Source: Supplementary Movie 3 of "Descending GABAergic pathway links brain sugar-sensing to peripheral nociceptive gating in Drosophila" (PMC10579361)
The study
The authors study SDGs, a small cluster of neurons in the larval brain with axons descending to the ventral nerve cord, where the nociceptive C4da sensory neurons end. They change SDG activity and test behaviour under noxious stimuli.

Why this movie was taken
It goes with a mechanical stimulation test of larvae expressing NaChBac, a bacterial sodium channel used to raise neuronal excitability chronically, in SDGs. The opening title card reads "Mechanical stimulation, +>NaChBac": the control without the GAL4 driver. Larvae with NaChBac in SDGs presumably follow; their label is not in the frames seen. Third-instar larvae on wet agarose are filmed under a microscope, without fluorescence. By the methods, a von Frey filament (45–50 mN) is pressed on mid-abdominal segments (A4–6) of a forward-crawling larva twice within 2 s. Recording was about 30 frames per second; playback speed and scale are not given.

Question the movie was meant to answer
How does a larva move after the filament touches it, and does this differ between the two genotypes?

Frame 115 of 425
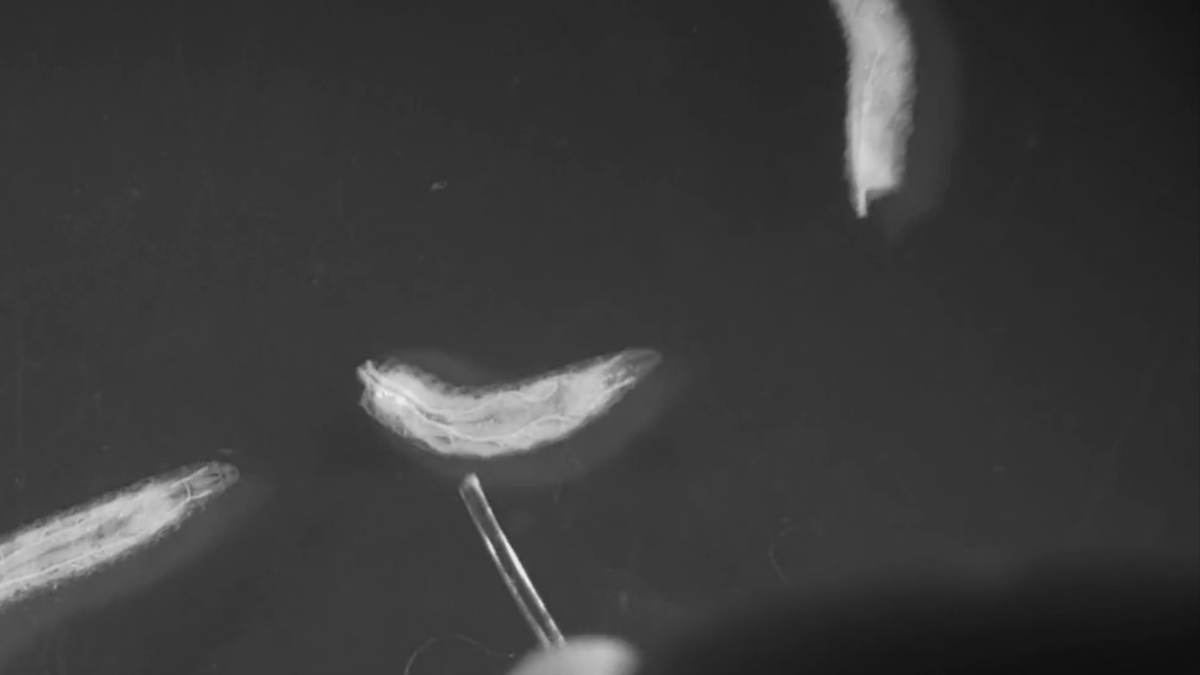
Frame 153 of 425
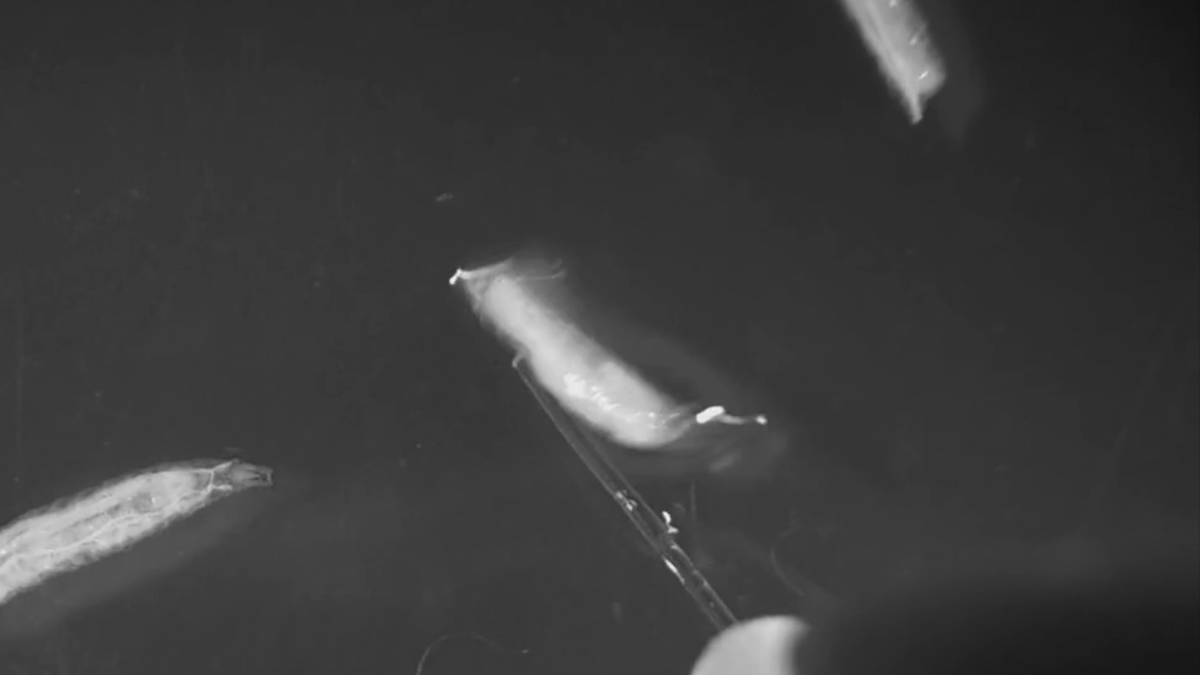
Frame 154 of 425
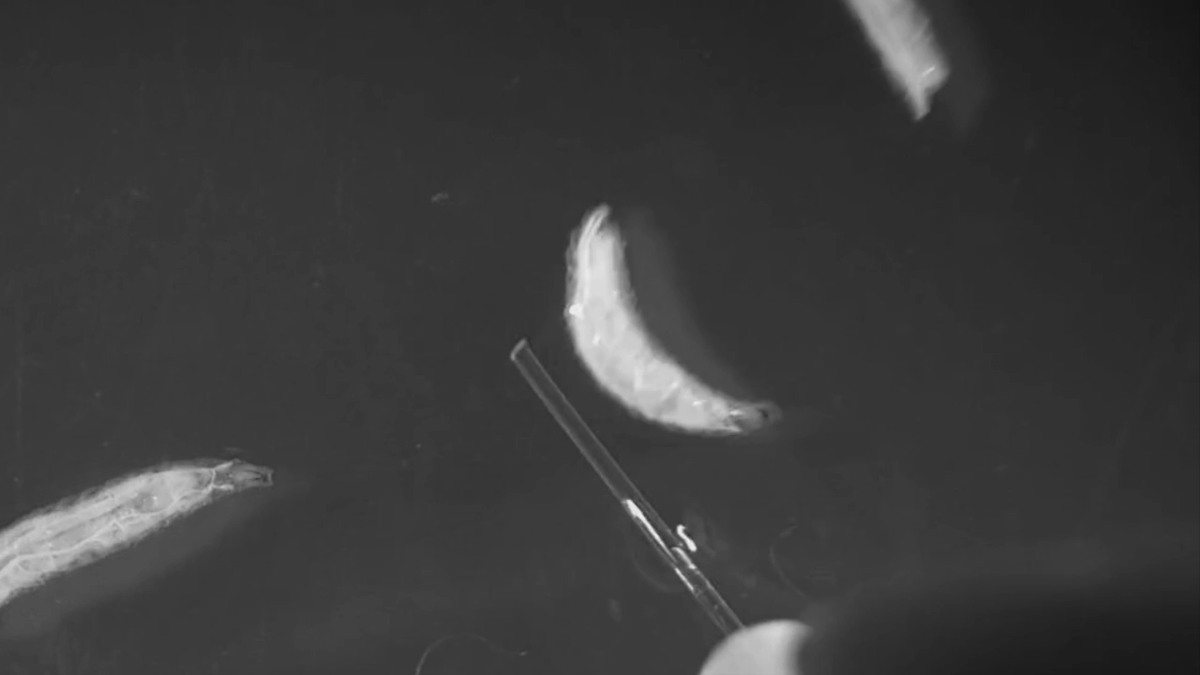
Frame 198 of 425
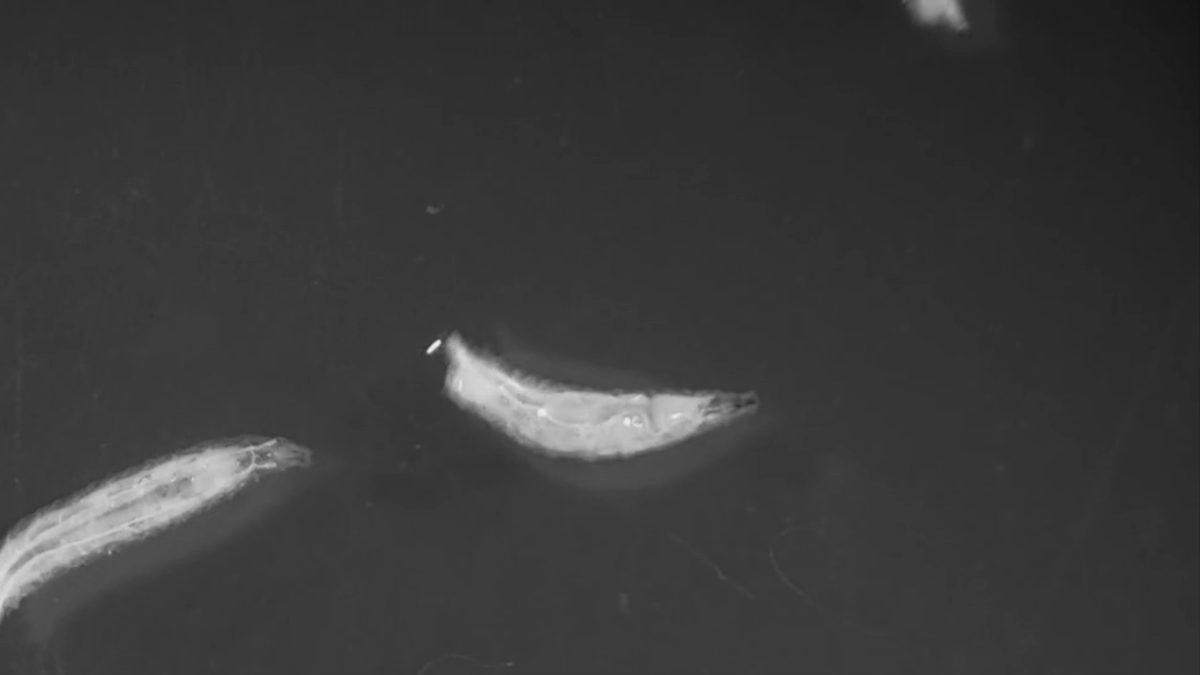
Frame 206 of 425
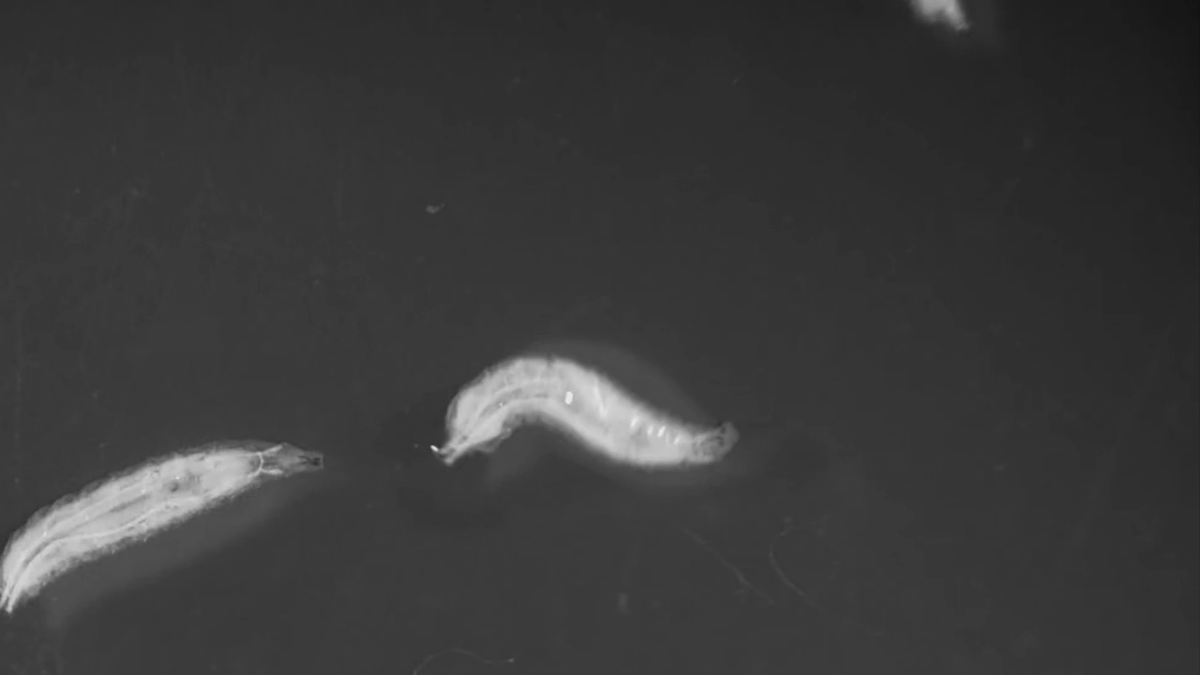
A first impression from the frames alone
Bend polarity separates active from passive bending: the control inverts its curvature away from the filament, the SDGs>NaChBac larva never does. Seen: the control is folded concave toward the filament (74), then bends concave away from it (98, 154–182), tightening after release. The SDGs>NaChBac larva is folded concave toward the filament (322–326, 376–391) and stays more weakly concave on that same side after release (332–350, 398–423). Inference: a sign change in curvature cannot come from the filament simply folding the body, so it is a cleaner mark of recruited one-sided muscle drive than bend depth. Its absence fits SDG activity blocking recruitment of bending itself, not only of rolling. With one larva each, frequency is unknown.

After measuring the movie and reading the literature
Bend direction does not mark active escape bending
In one movie the control larva curls away from the poking filament and the larva with over-excited brain neurons does not, but both poked larvae of a companion movie turn on their long axis while curved toward the filament side, so curl direction does not separate active from passive bending.

The decisive test, signed bend in many larvae per genotype, cannot be run: each movie shows one poked larva per genotype. The smaller test that could be run, the companion Movie 2, went against the rule in 2 of 2 larvae.

The difference in Movie 3 is mostly in the pixels. The +>NaChBac control is straight, is kinked at the tail by the first press, and after release bends away from the filament: midline angle -8 at frame 88, -69 at 104. After the second press the bend deepens from -50 to -106 between 154 and 166 while the filament leaves. A free body that keeps bending further must be using muscle. The SDGs>NaChBac larva stays concave toward the filament throughout.

Four details weaken the claim. The SDG larva was already concave on that side before contact (-37) and relaxes to about -20 after each release, so its later concavity may be posture. The press sites differ. The control later swings, untouched, to +43 to +53, concave on the original filament side. And the SDG larva goes from -17 to -62 at 354-368 under light contact, which may be push or active bending; it cannot be called purely passive.

In Movie 2 the +>Kir2.1 control turns on its long axis, no tracheae visible at 166-170 and dorsal tracheae from 174, concave toward the filament side. It then tightens to 91 degrees with no contact: active bending without inversion. The SDGs>Kir2.1 larva turns from a trachea-free surface to tracheae up at 266-296 at +49 to +94, although the filament is near or touching at the end. After the next press it is at -58 by frame 332 and rolls concave the other way.

This fits known mechanics: contraction travels round the body with its peak in the inner curve, and roll direction is independent of initial bend orientation (PMC13615696). My inference, untested, is that once the body turns, image side is no longer a fixed flank. Deepening after contact ends is the safer mark of active bending.

The source paper reports the underlying effect as rolling: 70% and 60% in controls, 16% with SDGs>NaChBac (Fig. 2f). I found no score of bend side or depth there, in Supplementary Fig. 2, or in the passages read. Separate control of bending and rolling is known (PMC5869015). Whether SDG excitation removes the bend as well as the roll stays open. The polarity rule fails in the larvae available, and interest is low.

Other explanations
1) First reader's rule (inversion = recruited one-sided drive; no inversion = passive bending). For: the 2 Movie 3 larvae. Against: 2 of 2 Movie 2 larvae turn while concave toward the filament side, which goes against the rule though it is fewer than the 'many' it named as refutation. Likelihood about 0.05 as a strict rule, about 0.2 as a statistical tendency.
2) Elastic recoil gives the control's inversion. Against: the bend grows from -50 to -106 over 154-166 and lasts to about 196 without contact. Likelihood 0.03.
3) Starting posture and press site set the sign. For: the control was straight and pressed near the tail, the SDG larva was already -23 to -37 and pressed nearer mid-body. Untested. Likelihood 0.6 as a contributor.
4) Image side is not body side: after rotation the poked flank lies elsewhere, so a sign change in the image need not be a change of contracting flank. Inferred. Likelihood 0.6 as a contributor.
5) SDG excitation blocks active bending as well as rolling. For: no deepening after either release (0 of 2 releases, 1 larva). Against: -17 to -62 at 354-368 under light contact may be active bending toward the filament. Likelihood about 0.25.

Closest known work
Nearest: PMC13615696 (2026; opened, passages). Muscle activity travels round the circumference with its peak in the inner curve; most bends began ventrally; roll direction depends on recruitment order irrespective of initial C-bend orientation. Same: accounts for why the image side of a bend is not a fixed mark. Differs: optogenetic, no poke, no SDGs.
PMC5869015 (2018; opened, passages). C-bend and rolling are separable; DnB-evoked bending does not need Goro, rolling does; DnB silencing lowers concave curvature. Differs: depth, not sign relative to a poke; no SDGs.
PMC11357356 (2024; opened, passages). Descending GABAergic feedback on escape; rolling defined as rotation in a C-shape. No bend polarity found.
PMC10264074 (2023; opened, passages). ABLK activation gives bending without rolling.
PMC3808285 (2013; opened, passages). Responses to wasp attack; no bend polarity found.
Hwang et al. 2007, cited in PMC5869015 for directional rolling, not opened.
Left as new: only that the bend side varies relative to a von Frey poke in 4 larvae, a descriptive point of low weight.

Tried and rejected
A check failed on a missing module, rerun as 15. A check returned nothing and was replaced by 25, whose final save failed after all values were printed. Not used: Movie 2 control at 64-92 and 152-166 (filament, hand or end-on view in the mask); 168-190 were remeasured (31), with 170-172 affected by glare. SDGs>NaChBac 394-410 in a check were remeasured with a larger opening (39); 392-400 remain uncertain. My earlier statement that this larva is bent only while pressed is narrowed: it relaxes after release, but bending at 354-368 under light contact could be active (39, 41). No pre-contact frames exist for SDGs>Kir2.1. The contracting flank could not be identified after turning. Searches 22-24, 29, 33, 35, 38 found no paper on bend side relative to a von Frey press; this is not proof of absence.

